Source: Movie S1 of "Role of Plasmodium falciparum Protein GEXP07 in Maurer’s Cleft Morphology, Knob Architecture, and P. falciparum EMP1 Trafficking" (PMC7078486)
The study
The authors purify Maurer's clefts, membrane-bound structures that the parasite makes in the cytoplasm of its host red blood cell, list their proteins, tag several with GFP, and test the role of one of them in the infected cell.

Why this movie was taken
It is part of the groundwork for the purification method, which uses parasites 14 to 18 h after invasion. It shows a live human red blood cell infected with a parasite of that age. Green marks the Maurer's clefts; the line is probably the one expressing the cleft protein REX1 fused to GFP, but the caption does not say so. The grey image appears to be transmitted light (differential interference contrast), overlaid with the green in a single panel. Live cells in this study were imaged by widefield deconvolution microscopy with a 100x objective. There are 21 frames; the frame interval and scale are not given, and no clock or scale bar is visible.

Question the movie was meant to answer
How do the Maurer's clefts behave over time inside the red blood cell at this stage, and do their positions change or stay the same?

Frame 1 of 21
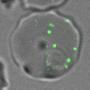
A human red blood cell has no nucleus, endomembrane system or vesicle traffic of its own, so the *Plasmodium falciparum* parasite inside it must build an export system. The parasite lives within a parasitophorous vacuole and sends proteins across the vacuole membrane into the host cytoplasm. There it forms Maurer's clefts, flattened membrane cisternae through which proteins such as the adhesin PfEMP1 are thought to pass on their way to the red cell surface. In other work, clefts of young parasites move rapidly by Brownian motion and become stationary around 22 h after invasion; membrane tethers that need the protein MAHRP2 contribute to this, while breaking down the remodelled host actin has only a small effect [PMC13259744]. This movie tests whether they are still free at 14 to 18 h.

Here the host cell keeps a broad, rounded outline, and the parasite is probably the faint ring-like body lying off-centre near its edge. The GFP-tagged cleft protein, probably REX1, is concentrated in about six or seven separate puncta, so a set of distinct clefts already exists. Some lie beside the presumed parasite, one close to the host membrane and others out in the cytoplasm, all in roughly the same half of the cell. The dark central spot carries no clear cleft signal, and I can't identify it. One frame cannot show whether these clefts are tethered or mobile.

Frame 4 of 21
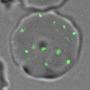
Most of the Maurer's clefts at this stage are not anchored: they change position between successive frames, while the red cell outline and the central dark spot stay put, so rotation or drift of the whole cell cannot explain it. Cleft signal has reached the half of the cytoplasm that was nearly empty at the start, with puncta now near the host membrane on that side and one against the dark spot. The clustering in one half that I noted earlier was therefore only a momentary arrangement.

The scatter shows no common direction. Mature red cells lack microtubule tracks, so the clefts are probably diffusing through the haemoglobin-rich cytoplasm. The jumps are too large to follow each cleft with confidence, and the extra puncta are more likely clefts entering focus than new ones forming.

One bright punctum, between the presumed parasite and the host membrane, stays almost in place throughout. It may be tethered, or trapped in that narrow gap.

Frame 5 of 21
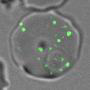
The clefts keep rearranging, but unevenly, as expected if they diffuse independently. Signal is lost from the cytoplasm beside the central dark spot and from the host membrane nearest the neighbouring red cell, while a punctum appears in the cytoplasm between the parasite and the opposite membrane. A cleft beside the membrane seems to have moved inward, so lying at the periphery does not yet mean being anchored there. Another brightens without moving sideways, probably by rising or sinking into focus.

Several puncta barely shift, including one near the membrane, one against the dark spot and the bright one beside the parasite. That last one moves by only about half its width, which fits loose confinement better than rigid fixation, though one interval cannot separate a tether from slow diffusion.

The parasite's rounded outline is now clearer, supporting its earlier identification. Weak puncta around and over it may be clefts above or below focus, or tagged protein still at the parasite or its vacuole.

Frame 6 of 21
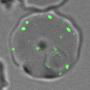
The clefts keep making short, uncoordinated moves, which fits independent diffusion within the haemoglobin-rich cytoplasm better than directed transport. Of two clefts beside the membrane, one appears to move inward while its neighbour barely shifts. On the side facing the neighbouring red cell, another has probably moved outward to the membrane, and a bright cleft slides along the periphery. If the host cell is 7 to 8 µm wide, these steps are roughly 0.4 to 0.8 µm. Clefts therefore seem able both to reach the membrane and to leave it, though one interval cannot show how long any of them stays.

The cleft beside the dark spot has shifted and dimmed, so its earlier stillness was probably a small step, not anchorage. A central cleft has nearly faded while one appears at the opposite membrane, more likely through focal changes than loss or formation.

The bright cleft beside the parasite takes a shorter step than most, about 0.2 µm, but in the same direction as in the previous interval. It has now moved about 0.5 µm along the gap between parasite and host membrane, so it looks confined to that gap but not held at one point in it. The weak puncta over the parasite have rearranged, favouring mobile clefts above or below it over protein fixed at its vacuole, though compression makes such faint signal unreliable.

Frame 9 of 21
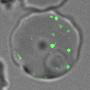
The clefts keep redistributing through the host cytoplasm, and clustering and clearing both still look transient. Two clefts near the membrane, on the side away from the parasite, close up into one elongated signal, then dim and vanish from focus. They probably overlapped and drifted out of the focal plane; nothing shows that they fused. That region is now almost empty and most signal again lies in the opposite half, much as at the start.

The faint signal at the parasite's inner edge brightens over the interval and ends as a strong punctum in the cytoplasm between parasite and dark spot, roughly 0.5 µm away if it is the same cleft. It could be a cleft just released from the vacuole, but one rising into focus is simpler. Most weak signal over the parasite has gone, again favouring mobile clefts above or below it.

The cleft squeezed between parasite and host membrane has dimmed but barely moved while the others rearranged. This persistence strengthens the case for a tether or tight confinement, without separating them.

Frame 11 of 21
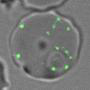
The clefts remain mobile midway through the movie, and the part of the cytoplasm that had emptied is repopulated. A bright cleft appears at the membrane on the side away from the parasite, where neither of the two preceding frames showed clear signal. The nearest candidates lie several times farther away than a usual step, so it probably came into focus there. Beside the membrane lower on that side, two clefts separate and then only one remains; overlap or loss of focus explains this without fusion.

The strong cleft between dark spot and parasite probably shifted toward the parasite in small steps and dimmed. At the parasite's far edge, a faint punctum persists and then brightens, which fits a cleft rising into focus, although export from the vacuole isn't excluded.

The confined cleft has regained brightness with only a slight inward shift, so its earlier dimming was probably defocus. A faint strand joins two clefts near the neighbouring red cell; it could be a tether, but blur or compression could produce it.

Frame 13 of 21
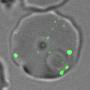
The clefts stay mobile, and one probably enters the narrow gap between parasite and host membrane. The cleft at the parasite's far edge seems to move outward in two steps of about 0.5 to 0.7 µm, dimming and then brightening, to lie beside the confined cleft. The latter barely shifts, so the gap itself may slow clefts, though a tether remains possible. Exchange of position between neighbours can't be ruled out.

On the parasite's flank, two clefts become one larger, brighter signal; overlap or focus explains this without fusion. Another cleft stays within about 0.3 µm of its place near the opposite membrane, perhaps restrained there.

Several clefts facing the neighbouring red cell dim in the first of these two frames and stay faint. The host outline stays equally sharp and other clefts stay bright, so a focal shift of the whole cell is unlikely; these clefts more probably moved above or below the focal plane. By the end the dark spot has a small pale centre, about the size and faintness of dim puncta nearby, so one cleft may be passing over or under it. The strand joining two of the dimmed clefts did not persist, which weakens the suggestion of a tether.

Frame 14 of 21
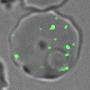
The clefts that dimmed together on the side facing the neighbouring red cell were probably not lost. Two bright clefts lie there again, within about 0.2 to 0.3 µm of faint earlier positions, as if clefts had come back into the focal plane, though different clefts could have arrived. The dark spot loses its pale centre, as expected if a dim cleft had been crossing it for a single frame.

On the parasite's flank, the large bright signal gives way to two clefts about 0.8 µm apart, with a fainter one nearer the membrane. The earlier merger was therefore probably overlap of separate clefts, not fusion. Two smaller clefts appear between dark spot and parasite; one may be the cleft previously beside the spot, but the identity is uncertain.

Movement remains uneven. Both clefts in the gap between parasite and host membrane stay there: one barely shifts, while the other moves slightly toward the parasite and dims. The cleft at the opposite membrane also hardly moves, so local restraint there is plausible, while other clefts remain free to diffuse.

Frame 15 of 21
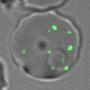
The cleft at the membrane opposite the parasite has gone from the place where it had kept within about 0.3 µm for several frames. If the host is 7 to 8 µm wide, a dimmer punctum now lies about 0.9 µm inward and may be the same cleft, but over that distance a match by chance is about as likely. Either it left the membrane or it went out of focus, so the restraint I suggested there was brief at most: a pause can look like tethering.

Other clefts still move unequally, as expected from diffusion. One facing the neighbouring red cell shifts only about 0.2 µm, another probably travels 0.7 µm alongside the membrane, and one near the dark spot moves about 0.4 µm toward the parasite. On the parasite's flank, one bright cleft remains where there were three signals; overlap or defocus could hide the others.

In the gap between parasite and host membrane, the long-confined cleft stays put while its dim neighbour disappears. A weak punctum farther round the parasite may be that neighbour, which would favour a tether on the first cleft over a gap that traps both. Faint signal along the parasite's rim may be tagged protein at its vacuole, or compression.

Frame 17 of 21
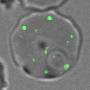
The clefts still move freely through the host cytoplasm, while the confined one stays within its gap. The bright cleft facing the neighbouring red cell shifts only about 0.3 µm, then apparently jumps nearly 1 µm to lie just inside the membrane. Such uneven steps fit diffusion better than steady transport, and arrival there does not show capture. Another bright cleft appears near the membrane on the side away from the parasite, where only faint signal was visible one frame before, so it probably came into focus.

The weak cleft below the parasite seems to move away from it in two steps, about 0.3 then 0.6 µm. The signal between parasite and host membrane first shifts by about 0.1 µm, reaching nearly 1 µm from where it began the movie, then turns back by about 0.3 µm and broadens, so a second cleft may overlap it. Slow movement back and forth along the gap fits loose confinement better than a short, rigid tether.

The faint parasite-rim signal does not persist, which weakens my suggestion of a stable vacuolar pool. A new weak punctum over the parasite could be a cleft above or below it.

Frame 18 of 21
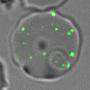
The clefts stay mobile, and one now reaches the host membrane where it faces the neighbouring red cell. This is probably the bright cleft that lay just inside it, about 0.6 µm away; it has made two outward moves in a row, but chance alone could produce that, and the next frames must show whether it is held there.

Elsewhere, two clefts beside the membrane on the parasite's side end up closer together yet distinct, after moving roughly 0.4 to 0.9 µm depending on which is which. The bright cleft at the opposite membrane shifts only about 0.2 µm. Strong signals appear above the parasite's flank and in open cytoplasm, over 1 µm from any clear predecessor, so they more likely came into focus than formed anew.

The confined cleft shifts only about 0.2 µm, but its signal narrows as a second punctum appears over the parasite's adjoining edge. The earlier broader signal may have included two overlapping clefts; division isn't shown.

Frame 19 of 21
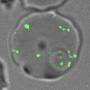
The bright cleft that had reached the membrane facing the neighbouring red cell has lost most of its signal, but a faint spot remains at the membrane within about 0.2 µm of its place. The simplest reading is that it stayed near the membrane and moved partly out of focus, although a different, dimmer cleft could lie there. The frame therefore shows neither release nor stable capture.

The two clefts beside the membrane on the parasite's side probably moved inward by about 0.4 to 0.8 µm, forming a row with a third. They remain distinct, and nothing shows a physical link.

On the parasite's flank, one bright signal gives way to three puncta only about 0.4 to 0.7 µm apart. Several clefts probably overlapped there, although division or entry into focus can't be excluded. The pair near the membrane away from the parasite probably came into focus.

The confined cleft shifts only about 0.1 µm, though it now looks two-lobed. The punctum over the parasite's edge persists about 0.8 µm away, supporting a separate cleft.

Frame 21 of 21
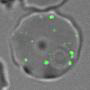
At the end of the movie most Maurer's clefts are still mobile, so clefts of 14 to 18 h parasites in this cell are not yet fixed in the host cytoplasm. The cleft near the dark spot moves about 0.7 then 0.5 µm toward the parasite, while one near the membrane away from it moves about 0.4 then 0.9 µm, partly inward. The row of three breaks up at once, with only weaker puncta over 1 µm away. The brightest cleft near the membrane on the side away from the parasite holds still for one frame and is then gone.

At the membrane facing the neighbouring red cell, the faint spot persists for one more frame. A bright cleft then lies just inside the membrane, about 0.5 µm away; it may be the same cleft back in focus after leaving the membrane, or another one.

The long-confined cleft shifts about 0.2 µm, then hardly at all. Its second lobe separates and ends beside a flank cleft, so that shape was probably two overlapping clefts.

The punctum over the parasite holds still for one frame, then vanishes, most simply by defocus. Unequal, undirected steps favour diffusion, with one cleft loosely confined to its gap; without the frame interval, speeds cannot be calculated.

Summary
The parasite supplies its host red cell with an export system that the red cell lacks. Maurer's clefts, marked here by a GFP-tagged cleft protein, are thought to relay proteins toward the red cell surface. From frame 1 the clefts are separate puncta, mostly in the parasite's half of the cell. By frame 4 they also occupy the other half, and by frame 6 several lie near the host membrane. That arrangement is temporary: part of the cytoplasm empties by frame 9 and is repopulated by frame 11. In frames 12 and 13 several clefts facing the neighbouring red cell are faint, and bright clefts lie there again in frame 14; the host outline stays equally sharp, so clefts probably moved in and out of the focal plane. Clefts approach the membrane, linger there for a few frames, then leave it or go out of focus (frames 11–15 and 17–21), and most remain mobile through frame 21. The host outline stays in place and the parasite shifts by only about 0.2 to 0.3 µm, so the clefts move within the cell. Their uneven, undirected steps fit diffusion, though no interval is given to measure speed. Near the parasite, signal persists in one narrow gap in all 21 frames.

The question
Most Maurer's clefts change position throughout, so they are not yet fixed at this stage in this cell. Frames 1, 6, 13, 17 and 21 show different arrangements inside a stable host outline. This agrees with other work in which clefts of young parasites move rapidly by Brownian motion and stop around 22 h [PMC13259744]. The movie answers clearly whether positions change, but only partly how clefts move. The nearest signal one frame later typically lies about 0.5 µm away, against about 0.8 µm between frames far apart, and this memory of position is nearly gone after three frames; many single-step links are therefore uncertain, and diffusion is inferred. One cleft between parasite and host membrane moves far less, typically about 0.1 µm per frame, yet it is not fixed: its signal lies nearly 1 µm along the gap by frame 16 and about 0.3 µm from its start by frame 21. Lengths assume a red cell 7 to 8 µm wide. One cell cannot show how general this is or when clefts become fixed.

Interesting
1. Signal in the gap between parasite and host membrane moves slowly along the gap and back again. This fits a cleft loosely trapped in a narrow space better than a short, rigid tether, but different clefts may occupy the gap in turn; frame 1 already shows two there. Confidence in confinement is moderate, in a tether low. Fast 3D tracking, photoactivating one cleft and electron tomography could separate these.

2. Clefts linger at the host membrane without clear lasting capture. One stays within about 0.3 µm in frames 11–14 and is gone in frame 15; another reaches the membrane in frame 18 and leaves only a faint spot there in frames 19 and 20. Release and loss of focus look alike, so confidence that capture is absent is low. Tracking the same cells in 3D into later stages, with the membrane labelled and tethers or actin disrupted, would test this; loss of the tether protein MAHRP2 leaves more cells with mobile clefts at 24 to 28 h [PMC13259744].

3. Close clefts appear to merge and then separate (frames 13–14 and 19–21), suggesting that they approach without fusing. Confidence is low to moderate, because overlap in depth looks the same. Differently photoconverted clefts followed in 3D would show whether they exchange protein.

